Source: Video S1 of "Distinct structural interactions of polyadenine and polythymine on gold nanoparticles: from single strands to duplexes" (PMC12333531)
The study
The authors attach thiolated single-stranded DNA (45 adenines or 45 thymines) to gold nanoparticles about 3.5 nm in diameter, and use spectroscopy and liquid-cell electron microscopy to study how the strands are arranged and interact. There are no cells or organisms.

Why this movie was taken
It follows polyadenine-coated particles in a silicon microchannel cell (100 nm gap, 30 nm silicon nitride windows) by HAADF-STEM, under continuous beam scanning. Gold appears bright on a grey, noisy background; no fluorescent marker is used. The text links S1 and S2 to an electron dose of 20 electrons per square ångström per frame. One panel, with black side borders; scale bar 20 nm. No clock is printed and the frame interval is not stated.

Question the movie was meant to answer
How do the particles move in the liquid over time, and how do their positions relative to one another behave?

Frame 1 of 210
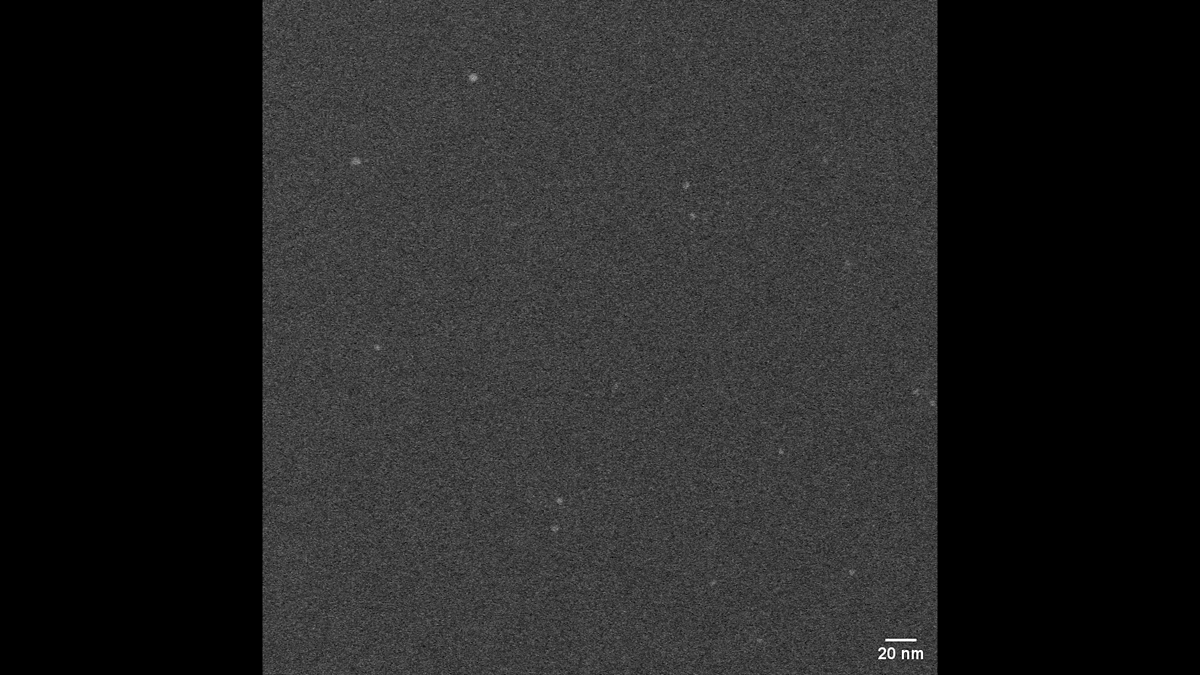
The system is a sparse population of DNA-coated gold nanoparticles in a thin liquid layer between two silicon nitride windows. Each gold core carries thiol-anchored 45-adenine strands, a soft, negatively charged corona. HAADF signal rises steeply with atomic number, so only the cores show and the DNA must be inferred. Adenines stack strongly, so polyadenine strands are stiffer than polythymine; a 45-mer would span roughly 14 nm if helically stacked, more if stretched. Coronas should repel one another electrostatically, yet strands from neighbours could also associate. The movie tests whether particles wander independently or hold their spacing.

About 15 cores are now scattered across roughly 430 nm, well separated and with no aggregate. Most are isolated, but three pairs sit about 13–20 nm apart centre to centre, too far for gold contact but close enough for coronas to meet. One still cannot distinguish linked partners from chance neighbours or particles overlapping at different depths in the 100 nm gap. Brightness varies, probably through core size, depth or motion during the scan. A free 3.5 nm particle in bulk water would diffuse too fast to register as a compact spot in a typical scan, so these are probably slowed, perhaps by interaction with a window.

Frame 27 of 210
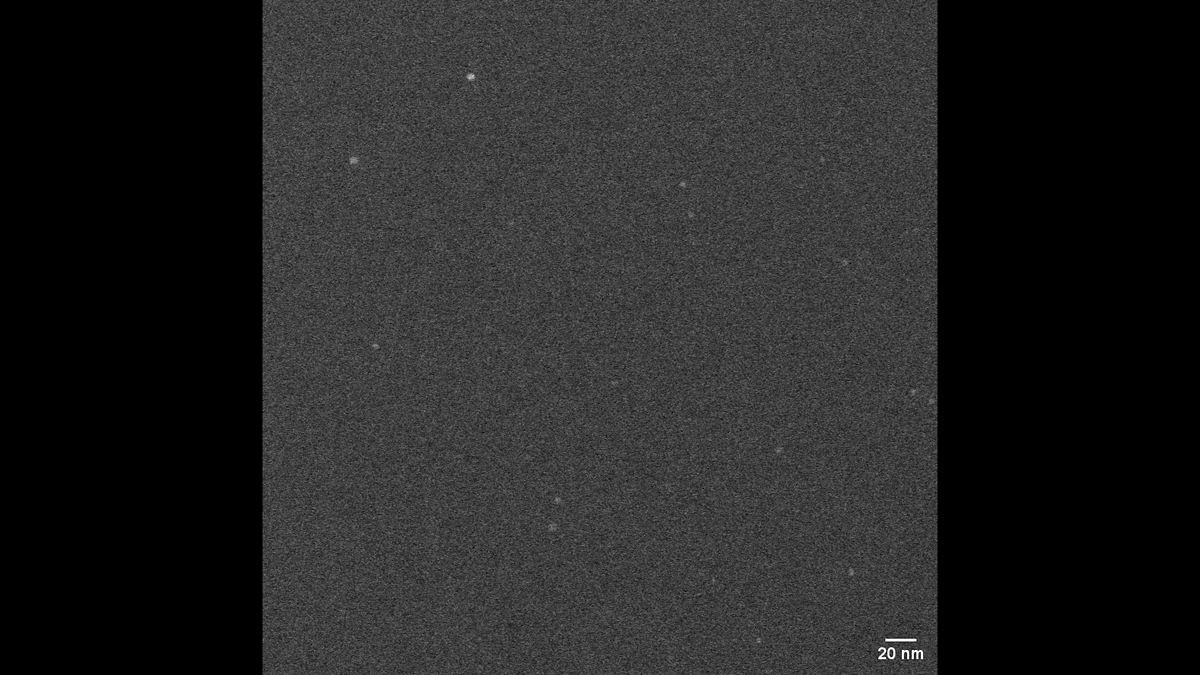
The particles are held nearly in place. Across these 27 frames almost every core shifts the same way by about 1–1.5 nm, as slow drift of the windows or stage would produce, and what remains is mostly around 1 nm or less, close to the localisation error for such faint spots. A freely diffusing particle with a DNA corona would cross the field in milliseconds, so this supports the earlier guess of slowing and probably means adhesion to a window, although a very viscous near-wall layer is possible.

The three close pairs keep their spacing at about 13, 18 and 20 nm, but isolated cores hold position just as well, so steady spacing does not yet show that polyadenine strands link partners. No pair closes to gold contact. A faint extra core, undetected at the start, is seen repeatedly from about frame 5; it may have arrived or merely risen above noise. Each exposure is shown twice, so these frames hold only about 14 scans; if the stated dose is per scan, strands have received roughly 280 electrons per square ångström. Beam damage to DNA is plausible but not visible.

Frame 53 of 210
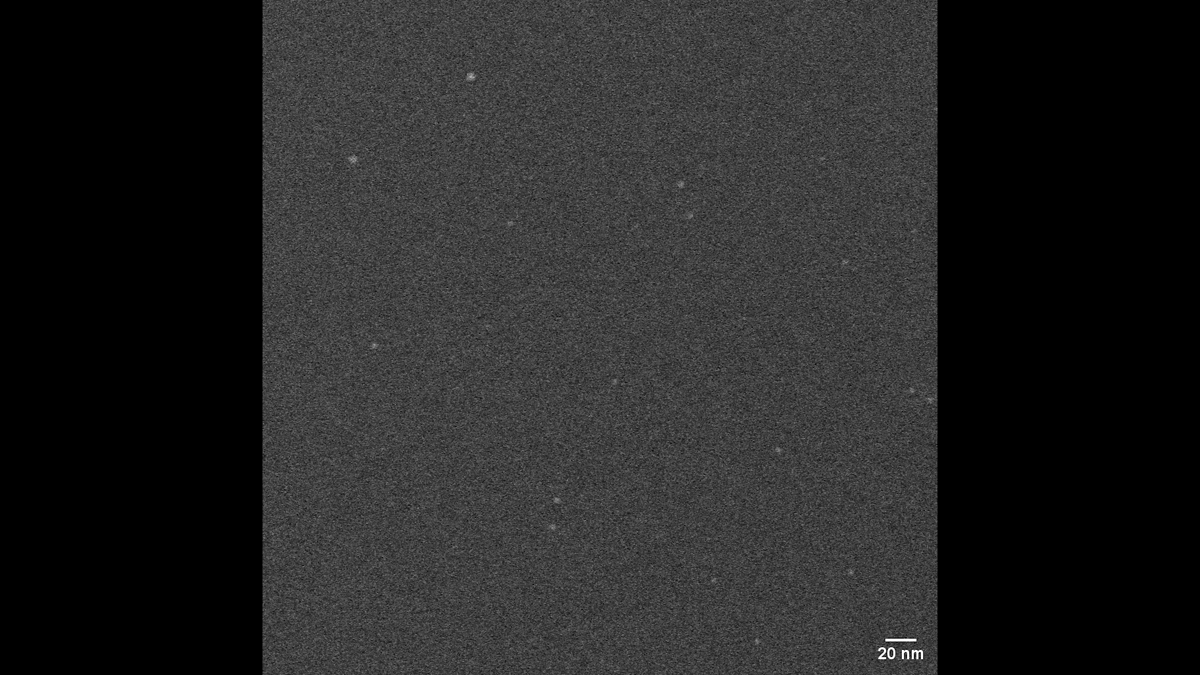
The particles remain held in place, and their arrangement is essentially unchanged. Most cores shift by no more than about 0.5–1 nm over these 26 frames, and the common drift seen earlier has nearly stopped. The faintest cores fade into the noise and reappear at the same sites, which fits weak signal better than repeated release and recapture, and makes it more likely that the late-detected core was there from the start.

The close pairs still sit about 13, 18 and 20–21 nm apart. The widest wavers by about 1 nm, no more than its frame-to-frame scatter. Each pair also keeps its orientation. Partners joined only to each other by flexible strands should tumble or swing, so each particle is probably anchored separately to a window, although links between coronas could exist as well. The accumulated dose, about 540 electrons per square ångström if the stated value applies to each of the roughly 27 distinct scans so far, has caused no visible detachment or merging of cores; whether the DNA is intact cannot be seen.

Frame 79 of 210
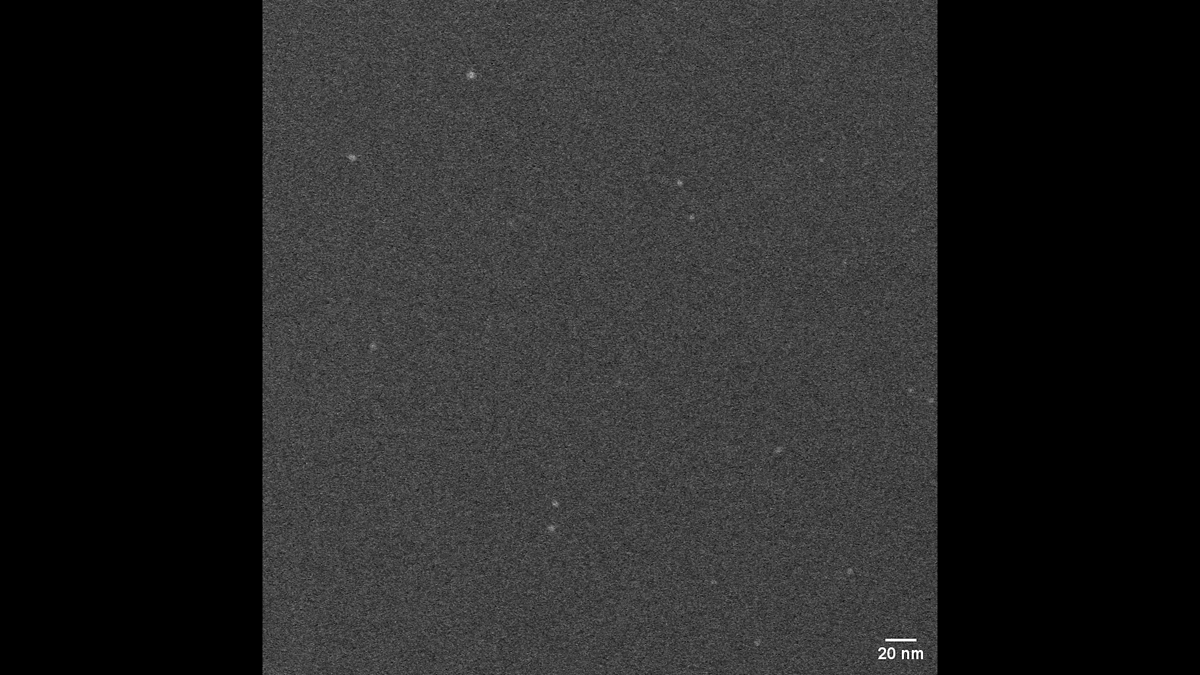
The particles are still held in place, but some now creep relative to their neighbours, the first relative motion clearly above scatter. In the narrowing pair, the centre-to-centre distance falls from about 18 to 16 nm, mostly because one core advances about 2.5 nm in small steps toward a partner that moves less than 1 nm. The widest pair opens steadily from about 21 to 23 nm, while the 13 nm pair changes no more than its faint cores can be located.

The grey background has also begun to rise, by about 5 percent since the opening. In HAADF this suggests more scattering mass in the path, perhaps a thicker liquid layer as the windows bulge, or beam deposits. The creep therefore begins while the cell itself is changing.

Opposite changes argue against a shared attraction pulling all neighbours together. Each particle probably shifts as some corona strands let go of the window and others re-adhere, with the beam possibly helping. Slippage of two windows carrying different particles could contribute, since some isolated cores also shift 1–3 nm in differing directions. Corona contact could bias the narrowing pair, but one 2 nm approach does not prove it. No cores touch.

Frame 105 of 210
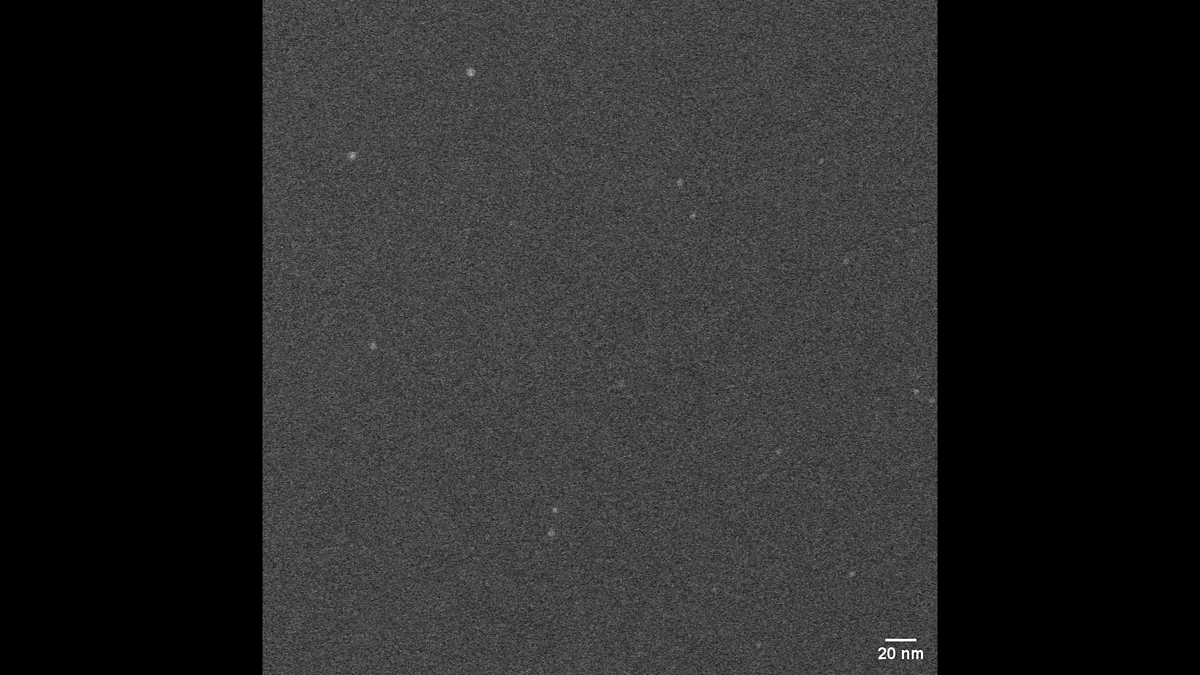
Some particles are no longer simply pinned: they creep across the window while staying slow enough to image. In the pair that narrowed before, both cores go the same way in small steps, but the trailing one covers about 4 nm and the leading one about 2.5 nm, so spacing keeps falling, from about 16 to 14.7 nm. Corona links or a shared patch of surface could carry them together. A faint core about 110 nm away moves nearly 5 nm similarly, however, so local liquid or window motion may contribute. That core also gains on another one ahead of it, cutting their nearly 50 nm separation by about 2.5 nm, although stacked coronas could hardly reach so far. Unequal creep can therefore close a gap without bonding.

The closest pair narrows from about 14 to 12 nm, mostly after the interval's midpoint, as one core advances about 3 nm toward a nearly stationary partner. If both lie at the same depth, about 8 nm separates the gold surfaces and the coronas probably interpenetrate or compress. The widest pair stays near 23 nm, and cores elsewhere shift only 1–2 nm, in differing directions. Attraction is plausible for the close neighbours, but uneven slipping of weakly held particles is equally so.

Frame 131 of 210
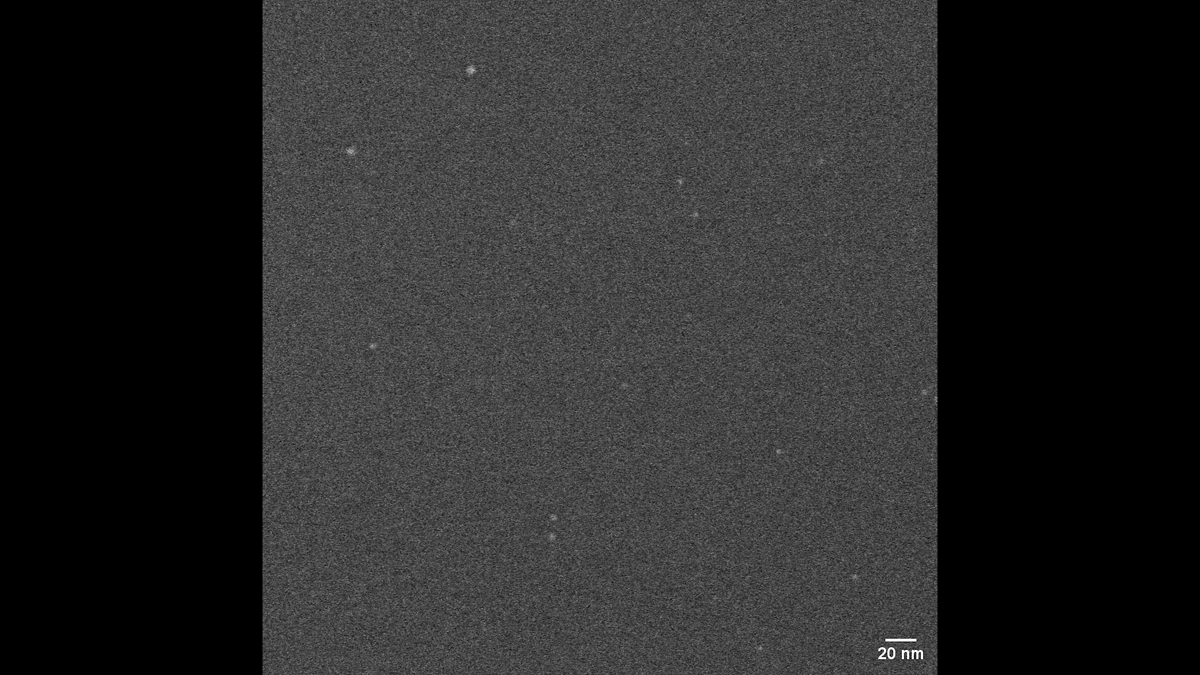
Two of the three neighbouring pairs close up while their cores slide across the window, consistent with attraction or shared tethering but not specific to it. In the pair that travelled together before, spacing falls gradually from about 14.7 to 12.5 nm: the trailing core moves nearly 5 nm and the leading one about 2.5 nm the same way. Drift common to both cannot explain that difference, but uneven creep can: two cores more than 40 nm apart elsewhere also close by about 2 nm, because the trailing one moves about 5.5 nm and the leading one half as far. In the closest pair, one core advances about 5.5 nm and spacing falls from 12 nm to below 11 nm; after that the field edge cuts the partner off, so an apparent 9 nm is only a lower limit.

In the pair still fully in view, gold surfaces are about 9 nm apart if at equal depth, so polyadenine coronas probably interpenetrate, tilt or compress, perhaps after beam damage. The widest pair holds near 23 nm, one partner almost stationary while the other creeps about 1.5 nm.

Several isolated cores also creep 2–5 nm, often outward, while others stay put, so local flow or uneven window motion may contribute. Simple outward stretching would widen pairs. Neither pair merges.

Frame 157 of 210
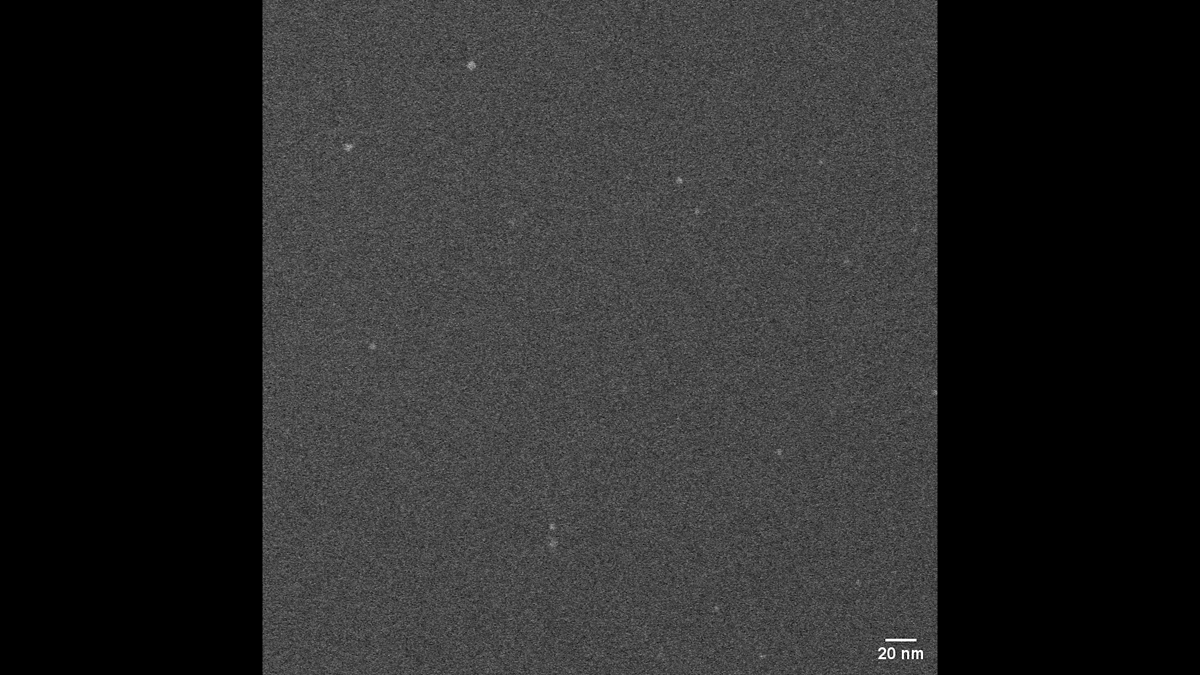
The remaining trackable close pair keeps drawing together while both cores slide the same way. The trailing core moves about 6 nm and the leading one about 4.5 nm, reducing their spacing from about 12.5 to 11 nm with some wavering. About 7.5 nm separates the gold surfaces if depths match, so the polyadenine coronas probably overlap or compress. Strand-strand association would fit, and shrinkage of beam-damaged DNA could help, but neither can be seen.

Other cores near the pair's side of the field travel about 4–7 nm the same way, so bonding does not explain the shared motion. Two of them, about 44 nm apart, also close by about 1 nm as the trailing one gains on the leading one. Cores at opposite edges creep outward by about 3 nm, while several others hardly move. The grey background is now about 15 percent above its opening level, so flow, beam charging or deforming windows probably act on unequally attached particles. Uniform stretching would widen the pair.

The pair at the field edge can no longer be tested: one core has moved about 7 nm outward to the edge and its partner is out of view. The widest pair stays near 23 nm, but it is turning: one core slips more than 2 nm sideways past a partner that barely moves.

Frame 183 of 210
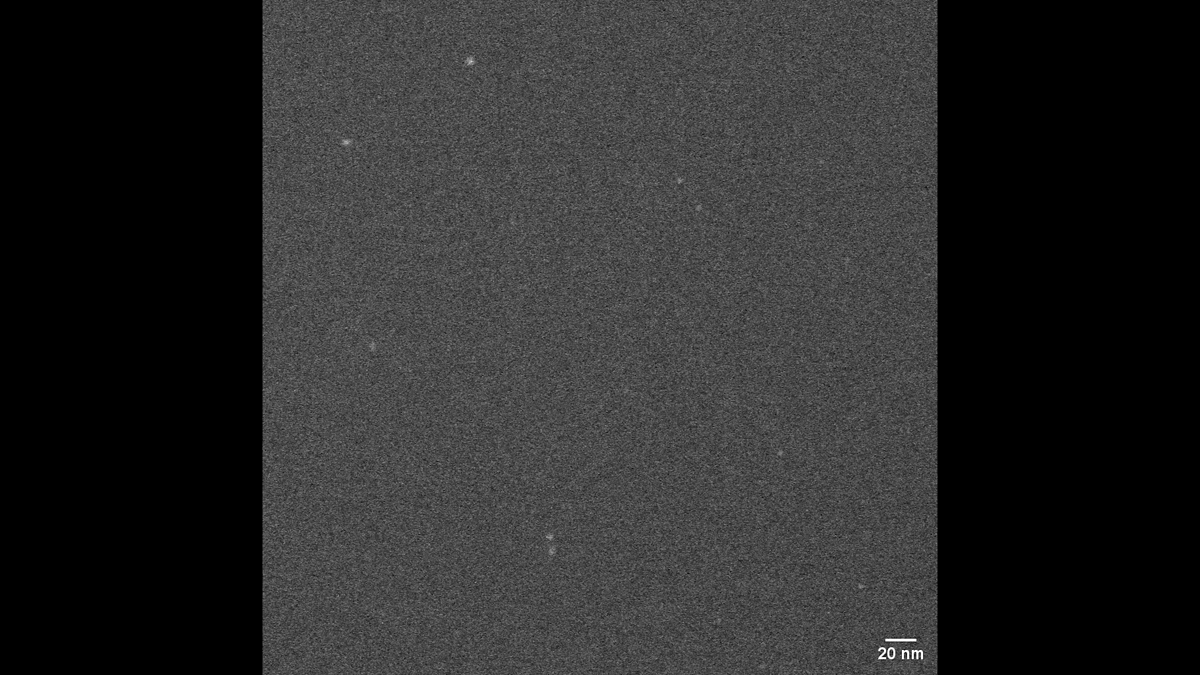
The remaining close pair continues to tighten as it is carried across the window. The trailing core moves about 6.5 nm and the leading one about 5 nm, gradually and in nearly the same direction, so spacing falls from about 11 to 9.5 nm, half its initial value. If depths match, about 6 nm of gap remains between gold surfaces, less than one stacked 45-mer is long, so the strands probably interpenetrate, tilt or are compressed. Attraction between coronas fits, but so does a leading core that grips the window more firmly.

The second reading has direct support. A faint core about 115–120 nm away moves roughly 7–8 nm the same way and gains on another core over 40 nm ahead of it, closing that gap by about 2 nm. Since relative motion first became clear, this distant couple has closed by about 8 nm, as much as the close pair has, although stacked coronas could hardly span it.

Two cores on the opposite side creep 2.5–3.5 nm outward, while others stay put. The widest pair narrows from about 23 to 22 nm as one core creeps about 2.5 nm past its nearly fixed partner. No cores make contact.

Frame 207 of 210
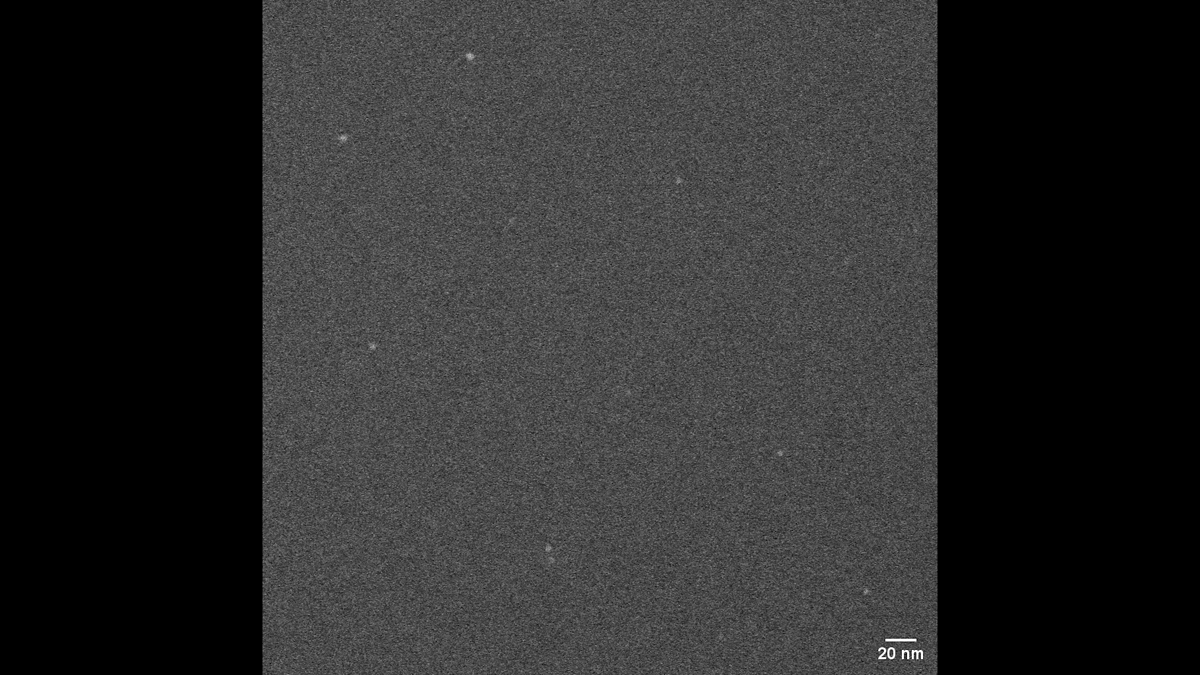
The last trackable close pair keeps tightening as it creeps across the window, but unevenly. The trailing core moves about 7 nm and the leading one about 5 nm. Their spacing wavers between about 8.5 and 9.5 nm, then falls to roughly 7.5 nm near the end. That leaves about 4 nm between gold surfaces if both cores lie at the same depth; a depth difference would hide a wider gap.

A faint core over 100 nm away moves about 10 nm the same way, and several outer cores creep 3–4.5 nm outward while others stay put. The grey background is now almost a fifth brighter than at the start, so the motion probably comes from flow, charging or window deformation acting on unequally held particles. Such uneven motion can bring a trailing core closer to a slower one ahead, so the pair's approach is compatible with polyadenine-mediated attraction but does not favour it over unequal adhesion. The widest pair narrows slightly, from 22 to about 21 nm, as one core keeps slipping past the other; that core is faint in the final exposure but still visible just before it. No cores visibly fuse.

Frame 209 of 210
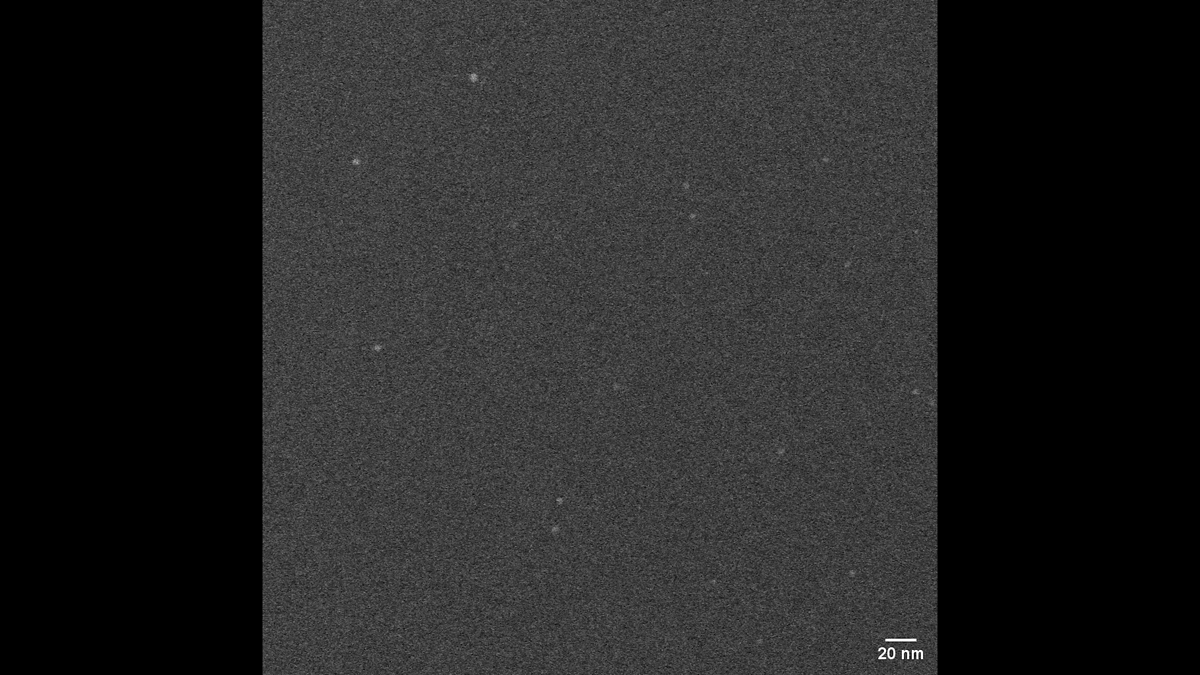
The particles probably have not dispersed: this looks like the movie returning to its opening state. In one new exposure, the tightly spaced pair opens from about 7.5 to 18–19 nm as its cores jump roughly 31 and 20 nm backward, matching the distances they had crept over the whole movie. The other pairs are again about 20 and 13 nm apart, the lost edge partner is back, and the faint core that crept farthest sits about 35 nm back at its starting site. The grey background, which had climbed almost a fifth, also drops to its opening value. Independent release and re-adhesion would hardly restore positions and background at once. The noise differs from the other exposures, so this is a separate scan, most likely the first of the series shown again at the end; both companion files of the paper end with the same kind of return. An elastic rebound of the windows seems much less likely.

So this jump should not be read as strands letting go. The real evidence ends before it: slow, heterogeneous creep, with two neighbouring pairs closing and a third staying near 20–23 nm while one partner slips past the other. Two unpaired cores also closed from nearly 50 to about 40 nm, so the approach is compatible with polyadenine-mediated attraction but not specific to it.

